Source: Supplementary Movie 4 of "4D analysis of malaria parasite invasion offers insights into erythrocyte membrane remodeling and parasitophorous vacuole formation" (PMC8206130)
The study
The authors use lattice light-sheet microscopy to film live Plasmodium falciparum (3D7) merozoites meeting human erythrocytes in 3D over time, and measure how the host cell membrane behaves.

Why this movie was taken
It belongs to the calcium experiments, without invasion inhibitor. Parasites are labelled with a MitoTracker dye (cyan; Deep Red according to the title card), the erythrocyte membrane with Di-4-ANEPPDHQ (magenta), and erythrocytes are loaded with the calcium reporter Fluo-4AM (yellow, brighter when calcium rises). The opening card is a colour key. The later layout has three image panels separated by thin lines, showing the same region from different viewing directions, with a clock (h:mm:ss) at lower right; which axis each panel shows is not labelled. The paper gives one volume about every 2.8 s for these calcium recordings. The last frame reads 0:01:38. No scale bar is visible in the frames provided.

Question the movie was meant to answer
Does the calcium signal change while a merozoite interacts with an erythrocyte, and if so where and when, relative to the parasite and the shape of the host membrane?

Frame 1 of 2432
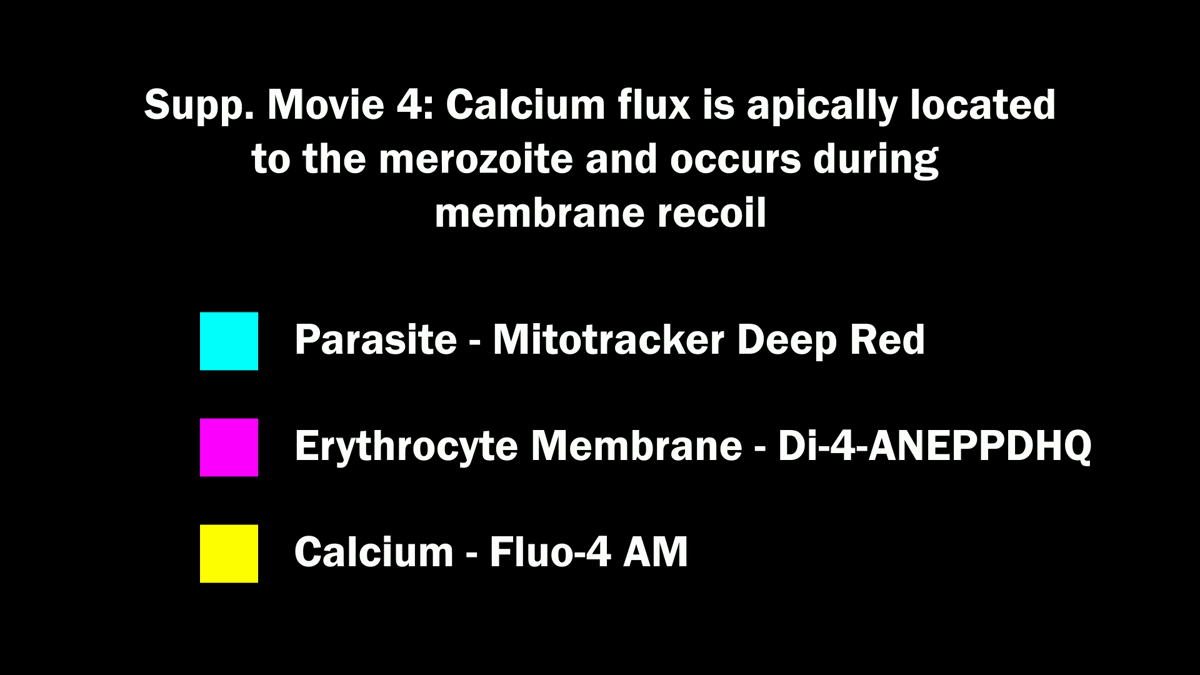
The system is a merozoite, the roughly 1-2 µm invasive form of *Plasmodium falciparum*, meeting a human erythrocyte, a cell with no mitochondria and no calcium-storing ER. MitoTracker should therefore mark the parasite, while Di-4-ANEPPDHQ outlines the host membrane. The erythrocyte's plasma-membrane pump keeps its cytosolic calcium very low, at tens of nanomolar against millimolar outside, so even a small local leak could brighten Fluo-4.

From other work, the merozoite attaches, deforms the host membrane and turns its apical end toward it. Secreted ligands then engage the host, including RH5 binding to basigin, a step linked to a calcium signal at the contact. AMA1 and RON2 next build a tight junction, and the parasite's actomyosin motor drives it inward as host membrane, with rhoptry lipid probably added, forms the parasitophorous vacuole. The experiment asks where calcium rises and whether this coincides with membrane deformation, recoil or entry. Calcium could come from outside through a transient apical opening, or from the parasite itself, since AM dyes can load it too.

No cells are visible yet: this is the title card, so the state of parasite and host is unknown. Its statement that the flux is apical and occurs during recoil is the authors' conclusion, still to be checked against the images.

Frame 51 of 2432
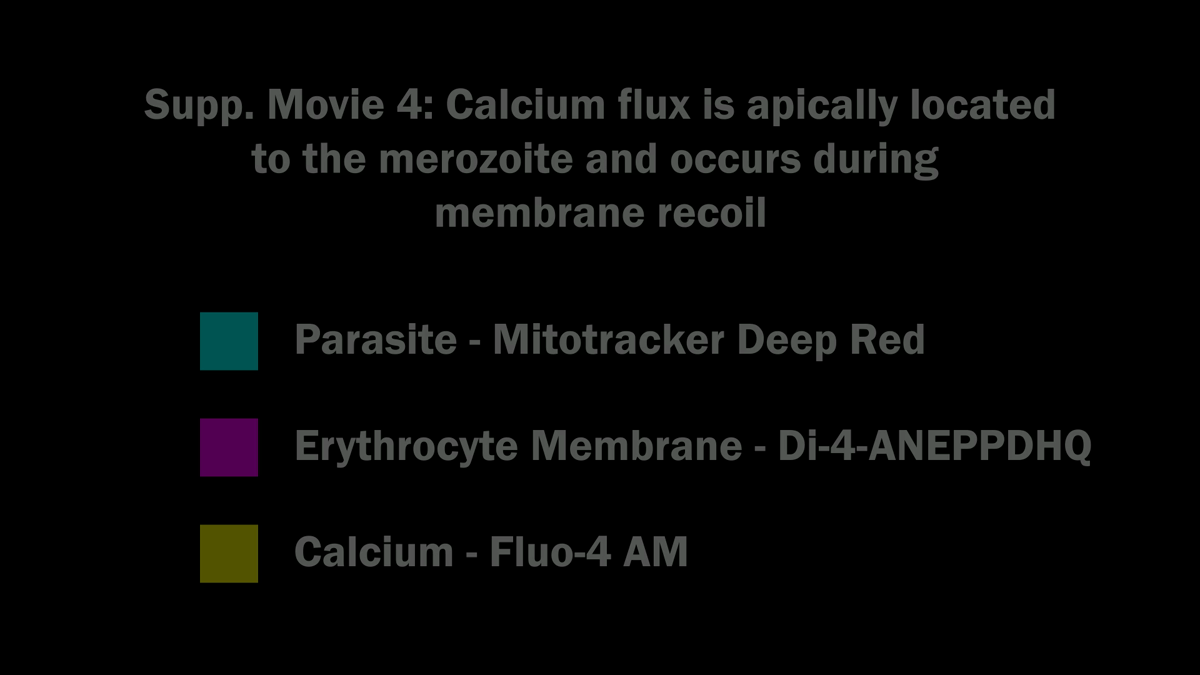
Neither merozoite nor erythrocyte has come into view yet: the title card is only fading out, so this interval says nothing about attachment, membrane deformation or calcium. The dimming of the key is an editing fade and not a loss of MitoTracker, Di-4-ANEPPDHQ or Fluo-4 signal.

The first images of the cells will need to supply a baseline: how bright Fluo-4 is in the resting erythrocyte, whether the parasite itself already carries Fluo-4 signal, and whether the host membrane is smooth or already indented at the contact. Without that baseline, a later bright spot beside the merozoite could be calcium entering the host, calcium or dye within the parasite, or simply more dye-filled cytosol gathered where the membrane folds.

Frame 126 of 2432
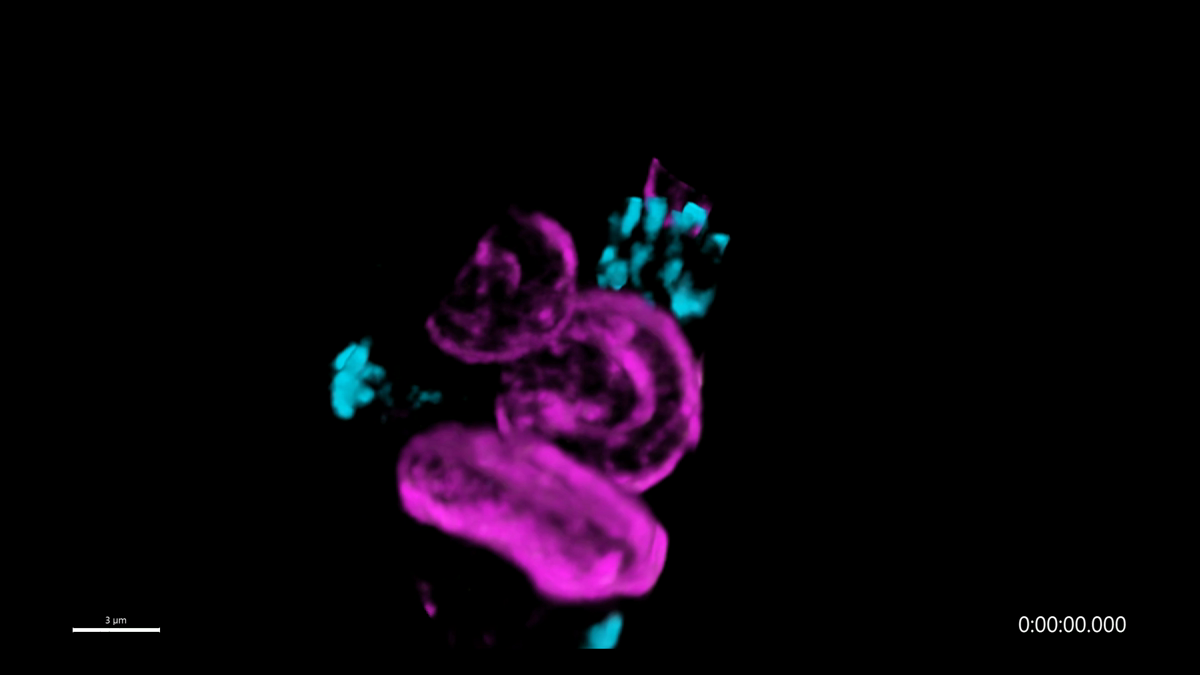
Three erythrocytes are at rest beside parasites that have not visibly begun to invade, giving a starting view of Example 1 at clock zero. Di-4-ANEPPDHQ shows their biconcave form: two tilted cells have rings around a central dimple and one lies nearly edge-on. These dimples come from the spectrin-supported resting shape, so they should not be mistaken for parasite-driven indentation.

MitoTracker marks about ten roughly micrometre-sized bodies packed beside the middle erythrocyte, probably merozoites in a late schizont or a just-released cluster, since each daughter inherits a mitochondrion. A second clump lies apart from the cells, with fainter bodies between it and them. Contact cannot be judged in this single projection.

No Fluo-4 signal is displayed in host or parasite. This fits low resting calcium, but the display threshold may hide dim signal, or the channel may be off in this overview. One time point shows no response yet.

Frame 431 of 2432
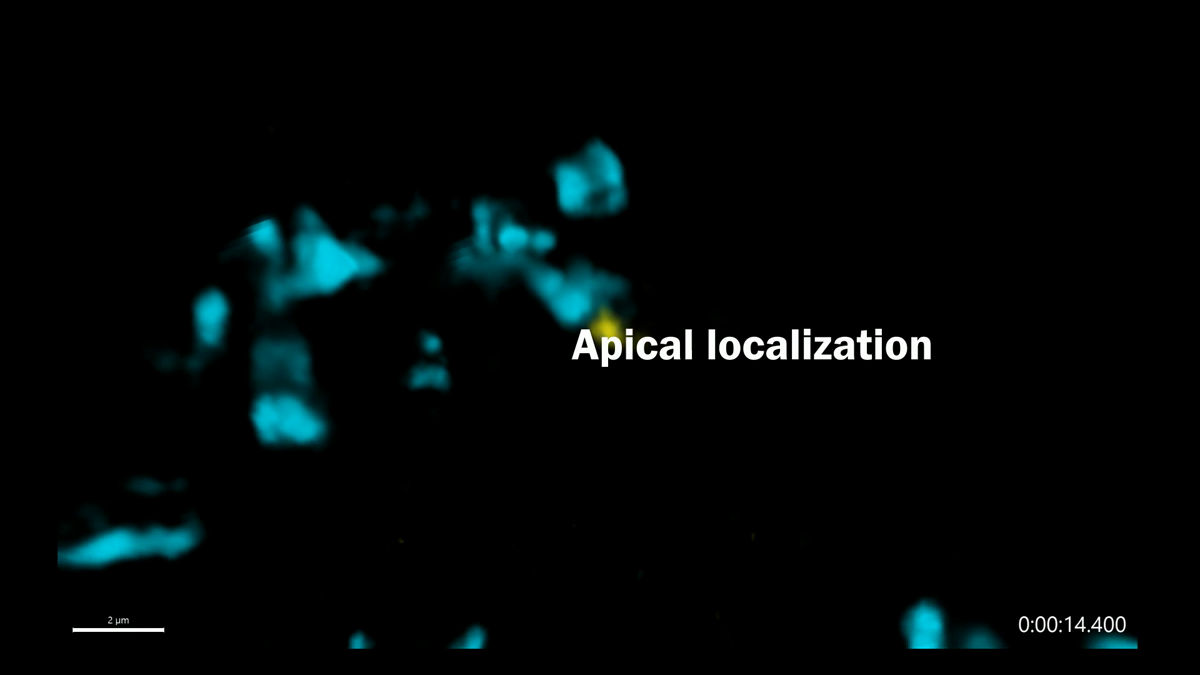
A merozoite has engaged the middle erythrocyte, and calcium has risen at their contact. The packed parasites spread apart from the second volume onward, some reaching the smaller cell, which supports a just-released cluster. By 0:03 one merozoite overlaps the middle cell's rim, and at 0:06 to 0:08 the rim folds inward in a shallow notch under a merozoite's tip. By 0:14.4 the fold is gone, leaving only a slight step, and a Fluo-4 spot well under a micrometre wide sits at the contact. Onset fits within one volume interval.

This fits the authors' labels of deformation followed by recoil with calcium, although the dent is small and I cannot follow one merozoite between volumes. The spot lies at the parasite's host-facing end, just beyond its MitoTracker signal. That fits an apical source, though MitoTracker does not mark the apex and polarity is inferred from contact.

The rest of the erythrocyte stays dark. Because free calcium should spread across a micrometre in milliseconds, the signal is probably confined at the interface, within the parasite apex, or continually supplied while dilution and pumping keep the bulk cytosol below display threshold. The clock is paused and the host membrane is hidden, not lost.

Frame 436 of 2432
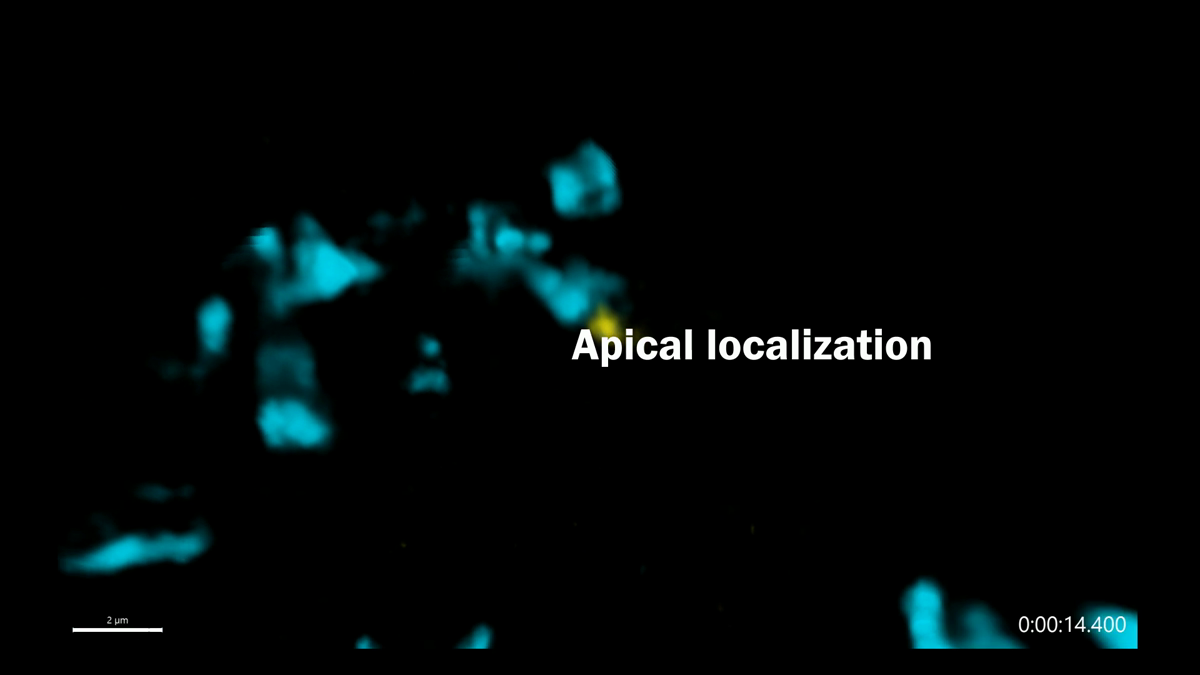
Neither parasite nor erythrocyte changes here: the clock stays at 14.4 s while the same volume is slowly turned, so the shifts of the MitoTracker-labelled bodies are not merozoite movement.

The turn does offer a modest check on where calcium rose. The Fluo-4 spot stays against the same end of the engaged merozoite as the other parasites shift by different amounts, which supports true closeness in depth rather than chance overlap. The rotation is still too small to say whether calcium lies in the parasite apex, the interface or the host cytosol just beneath.

The other parasites, at the same moment, show no comparable Fluo-4 signal. Calcium-independent brightness of dye-loaded merozoites is therefore an unlikely explanation, and the rise appears tied to this one contact. A calcium rise inside this merozoite alone remains possible. With the host membrane hidden, this view cannot test whether the signal coincides with recoil.

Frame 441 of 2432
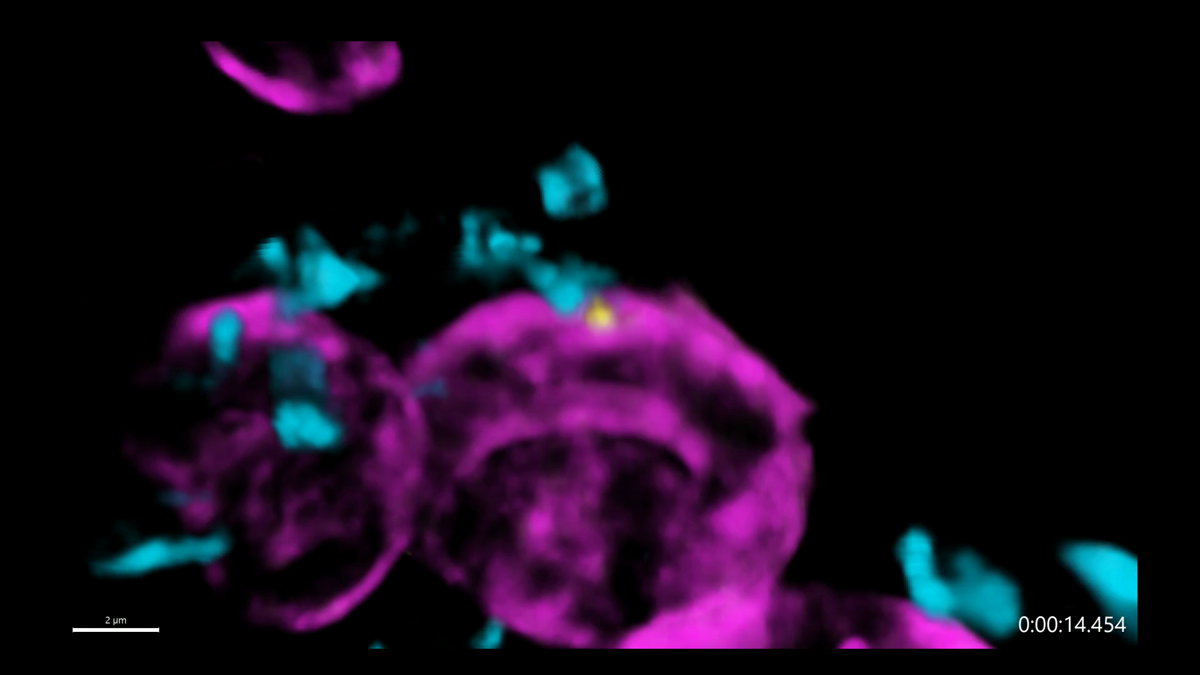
The calcium rise sits where the merozoite meets the middle erythrocyte. With Di-4-ANEPPDHQ shown again, the Fluo-4 spot falls within the host's rim membrane signal, while most of the parasite's MitoTracker signal remains outside the cell's outline. The clock advances only 54 ms, far less than one volume interval, so this is essentially the same biological moment and says nothing about how calcium changes.

The spot centre lies roughly 0.8 µm from the merozoite's brightest MitoTracker signal, towards the host. In a cell 1-2 µm long, that spacing fits calcium at the apex or the interface and makes a mitochondrial source unlikely. A thin layer of host cytosol just under the membrane remains possible, because projection and blur merge these layers.

The host membrane is at most shallowly dipped beside the parasite and does not visibly wrap it, so entry has not clearly begun. After the inward fold seen at 0:06 to 0:08, this smoother rim suits recoil, though the changed viewing angle could hide a remaining dent. Parasites overlapping the smaller erythrocyte still show no Fluo-4 spot, so apparent proximity alone does not produce the signal.

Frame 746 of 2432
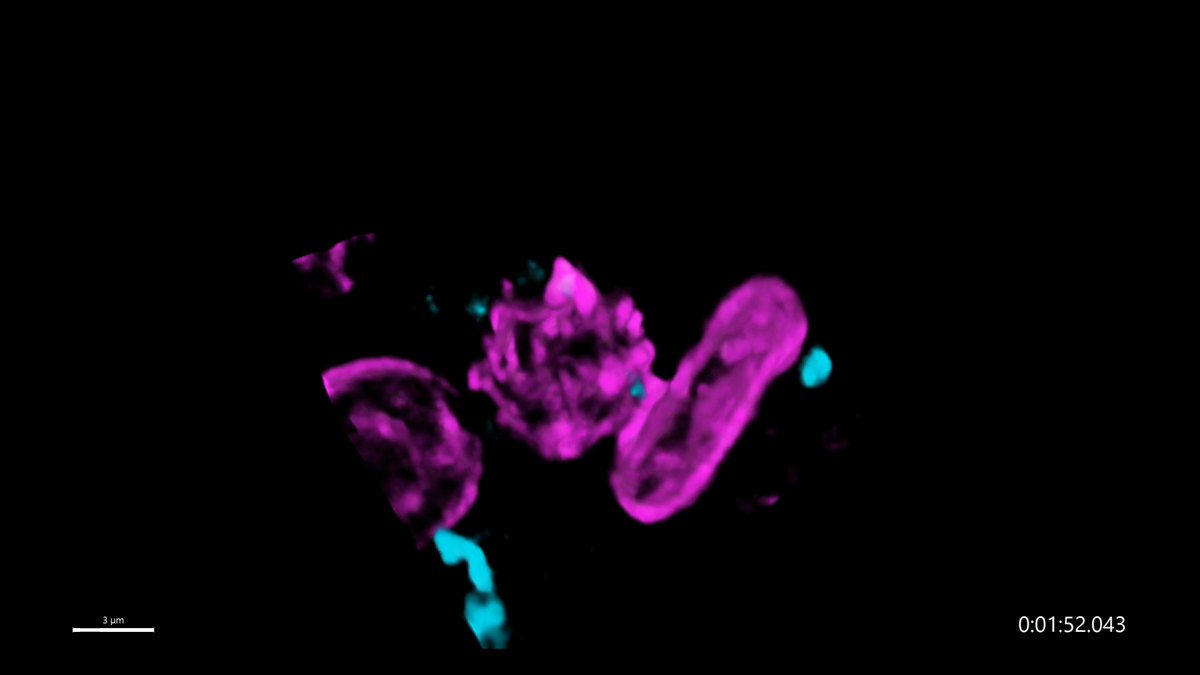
The merozoite that produced the calcium signal has probably entered the middle erythrocyte, which then becomes an echinocyte. The Fluo-4 spot is dimmer at 0:17 to 0:20 and gone by 0:22, so it is visible in only two volumes, roughly 6 s. The parasite's MitoTracker signal then sits in a notch of the host rim and lies within the outline by 0:28. By 0:44 an intense Di-4-ANEPPDHQ patch accompanies it, probably newly formed vacuole membrane and perhaps parasite membrane taking up dye, though projection cannot prove complete sealing. In other work the punctate signal lasts about 11 s on average and entry takes 10 to 11 s (PMC4344246), so this encounter is of the usual kind.

The host is still rounded at 1:06, develops spicules by 1:24 and is covered with them by 1:52, looking somewhat smaller. Its neighbour stays smooth despite a merozoite lingering at its rim, so the change follows the invaded cell rather than the medium or light.

Spiculation begins roughly a minute after the calcium spot, without a visible cell-wide Fluo-4 rise. A delayed cause is therefore likely, perhaps salt and water loss or outer-leaflet expansion, although calcium below the display threshold could contribute.

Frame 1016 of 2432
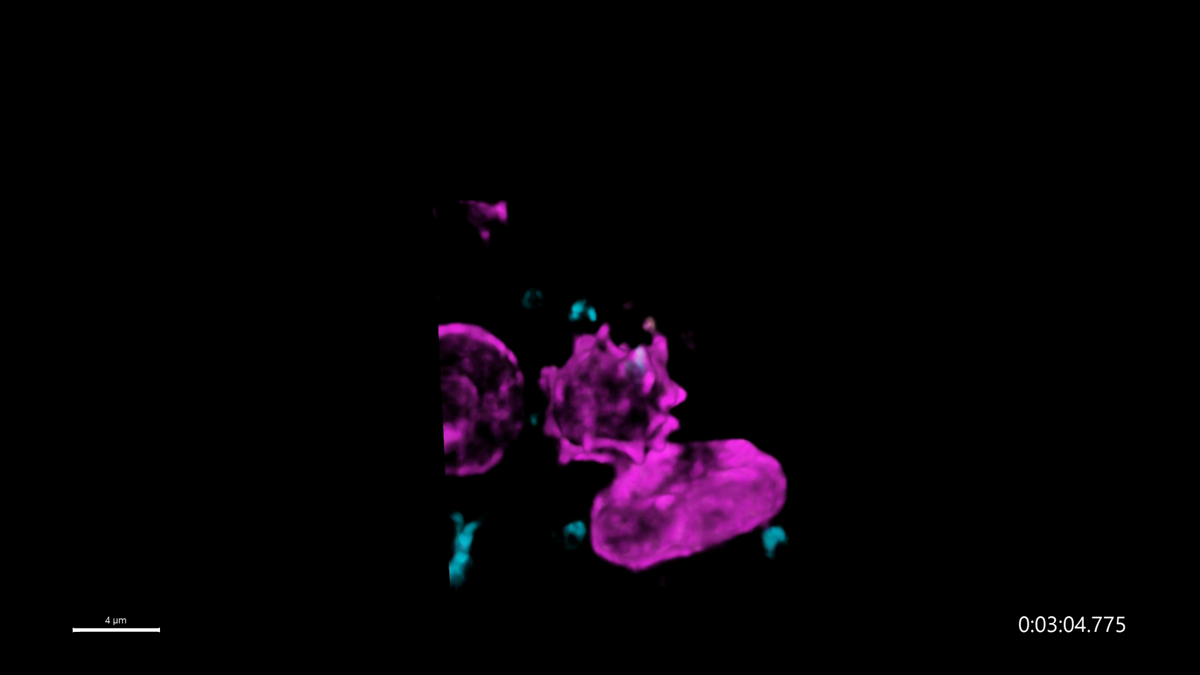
The invaded erythrocyte holds its echinocyte shape through 3:04, with no sign yet of recovery. Its spicules look more distinct and pointed, probably partly because the view is turning. Measured against the changing scale bar, the cell stays about 6.5 µm across including spicules, so any earlier shrinkage has not obviously continued. In other work this state lasts 5 to 10 minutes before the host relaxes (PMC4344246).

The parasite's MitoTracker signal stays with its Di-4-ANEPPDHQ patch near the host edge as the pair turns, which strengthens the case for internalisation in a vacuole just beneath the membrane.

No cell-wide Fluo-4 rise appears. From about 2:18, a faint speck that probably contains Fluo-4 appears at the tip of the membrane above the parasite, and it later stands off from the host beyond a spicule there. It could be a shed or tethered dye-filled vesicle from the entry site, but its origin is unclear.

The adjoining erythrocyte stays smooth despite touching the echinocyte, so the shape change does not spread by contact. A merozoite lingers at or near its rim without a Fluo-4 spot, suggesting proximity alone does not commit a parasite to invasion.

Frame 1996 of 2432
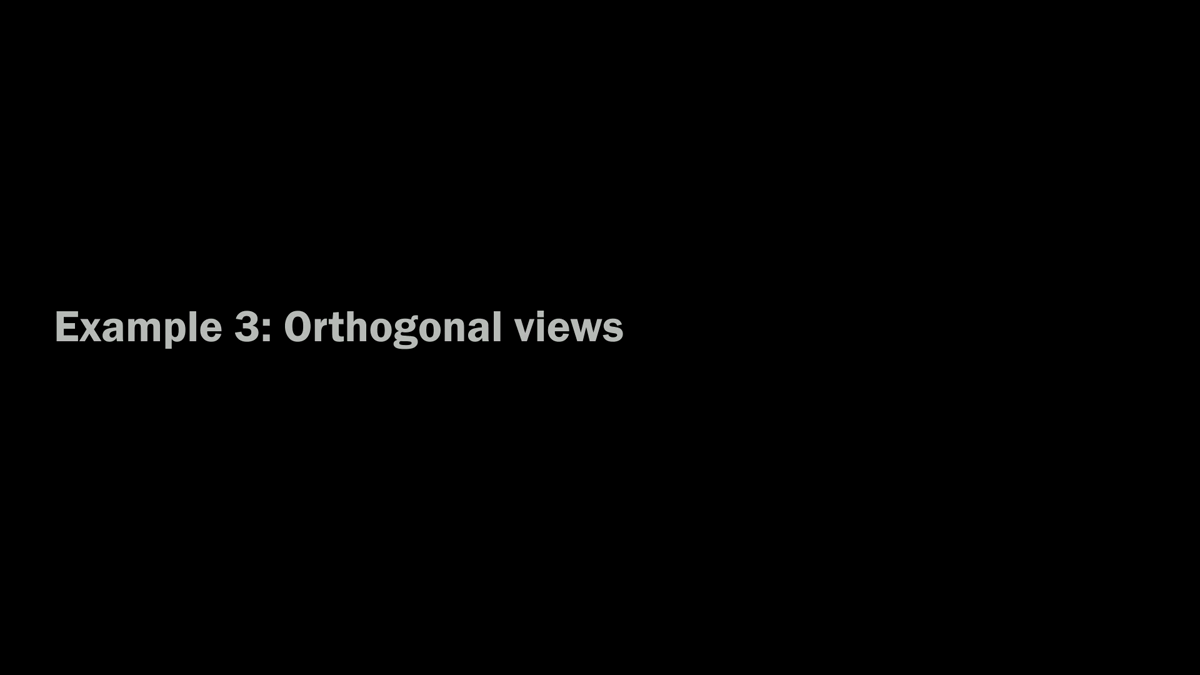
A second erythrocyte, Example 2, takes in two merozoites and gives two local calcium signals. A packed cluster disperses within seconds. At about 0:06 a Fluo-4 spot appears for one volume at the end of a merozoite on the host's face; by 0:15 a parasite near that site has membrane signal around it, so this contact probably led to entry.

A second merozoite then sinks into a deep pit at the rim in the volume shown from 0:17 to 0:20. As the view turns, Fluo-4 is already bright at its host-facing end while it is still embedded. In the next volume the rim has sprung outward, the parasite sits on top and the signal spreads along the contact. Calcium therefore appears to begin in the pit and continue through recoil, though parts of one volume are recorded at slightly different times. Fluo-4 fades by about 0:27, and the parasite lies inside the outline by 0:29.

Spicules appear around 1:01 to 1:05, about 40 s after the second signal, and the host is an echinocyte by 1:11. By 3:05 to 3:16 they look shorter over most of the cell, suggesting recovery. A neighbour carries a Fluo-4 speck from the start yet stays smooth, so a bright speck alone does not mark invasion. The card for Example 3's orthogonal views then opens.

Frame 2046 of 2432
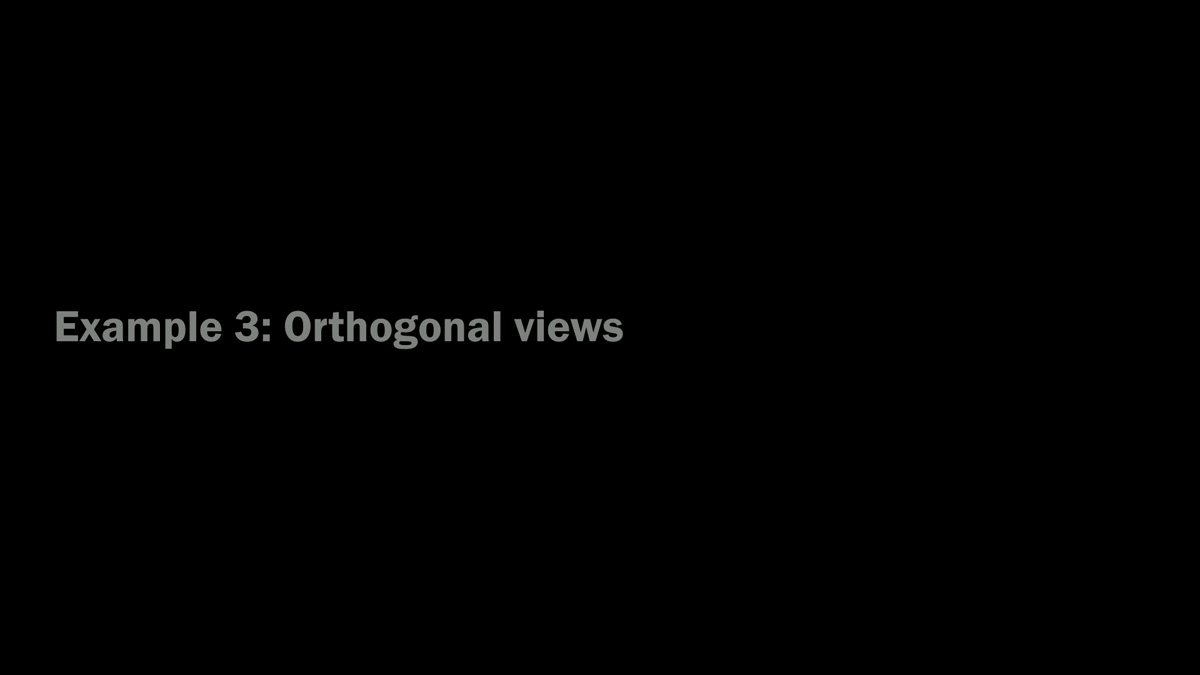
No merozoite or erythrocyte has appeared yet: the Example 3 card only brightens and then fades, so this interval says nothing about calcium, membrane shape or entry. The evidence so far rests on three contacts on two hosts, all followed by apparent entry and spiculation of the invaded cell, and Example 2's cells were the last seen before this card.

Example 3 should be treated as a separate encounter with its own baseline. Its orthogonal views could separate the parasite apex, the contact and the host cytosol beneath, which projection merged before, and could show whether calcium again starts while the membrane is still indented. A rise without later entry would suggest that calcium marks apical engagement rather than completed invasion. Entry without a visible rise would suggest that the signal is not required, or that it fell below the display threshold or between volumes.

